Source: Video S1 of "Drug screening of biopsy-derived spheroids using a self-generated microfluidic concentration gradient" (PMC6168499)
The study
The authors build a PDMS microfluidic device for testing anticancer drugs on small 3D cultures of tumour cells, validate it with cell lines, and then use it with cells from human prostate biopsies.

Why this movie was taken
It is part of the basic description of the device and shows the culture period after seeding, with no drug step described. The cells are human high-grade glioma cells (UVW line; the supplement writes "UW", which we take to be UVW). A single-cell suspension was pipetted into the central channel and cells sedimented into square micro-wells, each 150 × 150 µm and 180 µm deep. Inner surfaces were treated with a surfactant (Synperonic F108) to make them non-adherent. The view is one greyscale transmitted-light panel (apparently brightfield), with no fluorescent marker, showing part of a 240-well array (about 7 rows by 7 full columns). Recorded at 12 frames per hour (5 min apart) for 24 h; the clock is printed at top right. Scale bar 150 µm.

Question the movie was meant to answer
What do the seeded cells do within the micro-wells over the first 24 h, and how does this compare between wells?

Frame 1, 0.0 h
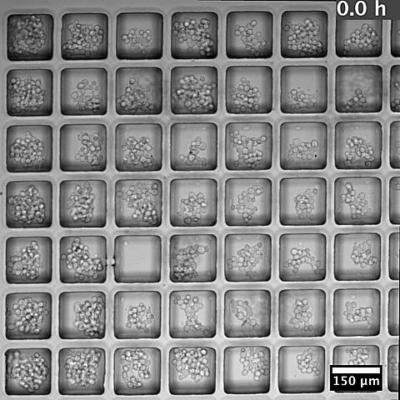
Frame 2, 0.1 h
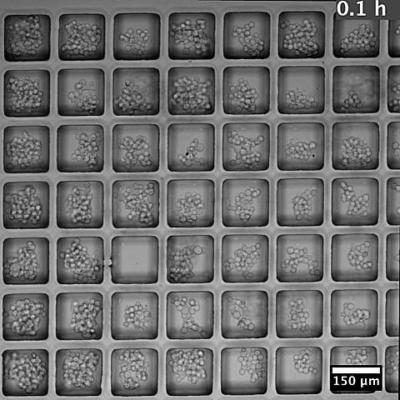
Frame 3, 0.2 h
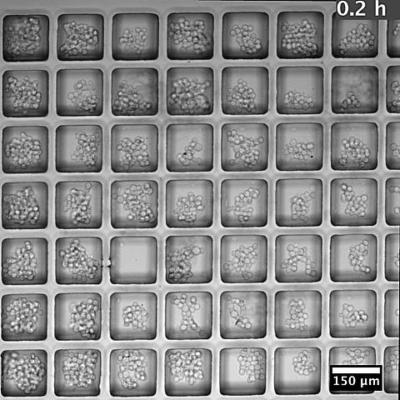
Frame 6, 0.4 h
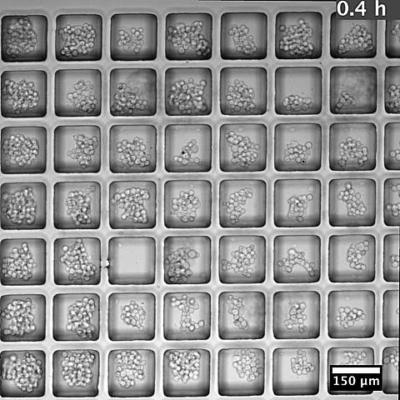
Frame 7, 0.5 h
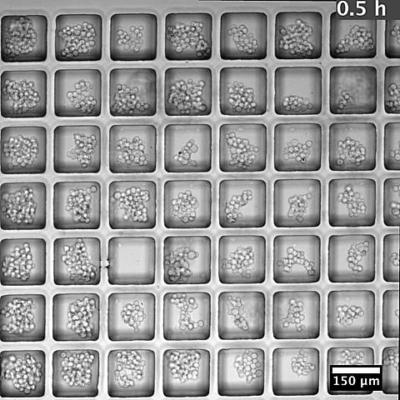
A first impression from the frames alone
Groups change from pliable clusters that reshuffle between frames to bodies that keep their arrangement. Seen: in the first hours small groups fold, open, split into lobes and rejoin between successive frames, while by about 20 to 24 h most keep their outline from one frame to the next. Inference: the aggregates may pass from a fluid-like to a more solid-like state as contacts widen. Loss of visible features in smoother aggregates, or early mechanical agitation of loosely bound cells, could mimic this.

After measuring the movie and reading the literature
Glioma clusters gradually hold their cell pattern
Over 24 hours, clumps of glioma cells in tiny wells keep their visible cell pattern better from image to image (all but one of 29 clumps over one-hour steps), but the change is gradual and incomplete, so it fits ordinary maturing of a cell clump and does not prove a switch from liquid to solid.

Glioma cells that settle into non-adherent wells first make loose strings and sheets, then draw together. The first reader saw groups refold between frames early and hold their arrangement late, and suggested a passage from fluid-like to solid-like.

The test that would settle the interpretation, tracking whether cells swap neighbours, cannot be run: there is no nuclear label, late cells are unresolved, and automated early tracks failed.

The observation holds. After removing stage drift, I asked how well each group's cell pattern matched a later frame after the best rotation and shift. Over 60 minutes, similarity rose from 0.44 to 0.64 in small groups, up in 18 of 19, and in 10 of 10 larger groups. Unrelated wells scored 0.32-0.34 and a known rotation 0.93 at all times, so smoother texture does not explain the rise. Over 5 minutes, local motion left after subtracting rigid movement fell in 17 of 19 small groups and 10 of 10 larger ones. An imposed sliding was detected equally well early and late. Wells did not change in step, which argues against agitation after the opening frames.

Several results narrow the claim. Outline overlap between successive frames was already 0.845 early and reached only 0.869, so interior pattern carries most of the effect. Over 15 minutes, non-rigid motion fell in only 13 of 19 small and 6 of 10 larger groups on re-run. The rise dips at 16-18 h. Late groups still move above the rigid floor, and only about half the attainable pattern survives an hour. By eye, late groups still change outline. An apparent size difference disappeared when tested.

The best account, about 65%, is ordinary aggregation and maturation of contacts. Area falls by about a quarter over the day, but wells that shrank more did not slow more, so a direct link to compaction is unproven. Folding of a connected strip was seen in one well. Tumbling out of the focal plane cannot be excluded.

The source paper reports compact spheroids within 48 h and plots shape factor only daily. I found no account of rearrangement there; its supplementary figure images could not be opened. The nearest paper opened describes early ovarian cancer clusters with moving cells and mature ones with immotile cells, as liquid-like and more solid-like. What remains new is the case: a glioma line, 29 wells, within the first day.

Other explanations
1. True fluid-to-solid change (neighbour exchange stops): about 0.12. For: retention up, non-rigid motion down. Against: gradual, incomplete, 15-min non-rigid motion falls only weakly. Deciding test, 3D nuclear tracking, cannot be run here.
2. Geometry and tumbling: thin sheets fold and cells move out of plane early; rounded bodies do so less. About 0.18 as main cause, and likely contributes. For: lost patches at 15 min fall 0.21 to 0.08; 60-min fitted rotation falls about 20 to 13 deg; compaction amount itself does not predict the effect. Against: the 5-min fall survives removal of in-plane rigid motion. Out-of-plane motion cannot be excluded from one focal view.
3. Texture loss or smoother image: under 0.03 (controls flat).
4. Stage or fluid agitation: under 0.03 after frame 8 (no synchrony). Frames 1-5 do show real stage drift.

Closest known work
Nearest: PMC8358442 (opened). Ovarian cancer spheroids: early moruloid clusters permit intercellular movement, mature blastuloid ones have smooth contours and immotile cells, discussed as liquid-like versus relatively solid-like. Same: mobile, rough aggregates become smooth and less mobile. Differs: labelled ovarian cells, 1-2 vs 7 days, lumen and basement-membrane coat. What is left as new: a glioma line, within the first day, in many wells at 5-min spacing.
PMC6361217 (opened): spheroid formation in HC11, 4T1, T47D split into aggregation, compaction, growth, with rearrangement and adhesion reinforcement. Same process; other cell types, area-based.
PMC6023212 (opened): brightfield microwell aggregation every 5 min for 16 h. Near-identical imaging; morphology, not pattern retention.
PMC9818602 (opened): glioblastoma and astrocyte jamming plus aggregation assays; adhesion maturation linked to slowing, judged less important for its U138 line. Fluidity measured in 2D layers.
PMC7387529 (opened): spheroid fusion beyond liquid-drop model. Related only.

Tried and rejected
- Size dependence: a check suggested larger groups did not slow. A direct test found they do (pattern retention up in 10/10 at 60 min; 5-min residual down in 10/10), with no difference in change from small groups (p=0.11-0.40). Withdrawn.
- Per-well link between compaction and slowing: not found.
- Texture loss, feature coarsening, window size, blur as causes: rejected.
- Stage or fluid synchrony: rejected.
- Area versus retention across 19 wells: none (rho -0.05 early, -0.01 late).
- Automated single-cell linking: unreliable, so no neighbour-exchange rate.
- First segmentations in checks: replaced in a check. A check stopped before its shear control printed; rerun in a check.
- Late rounding of a fused body by mask solidity: no trend, 0.83-0.92.

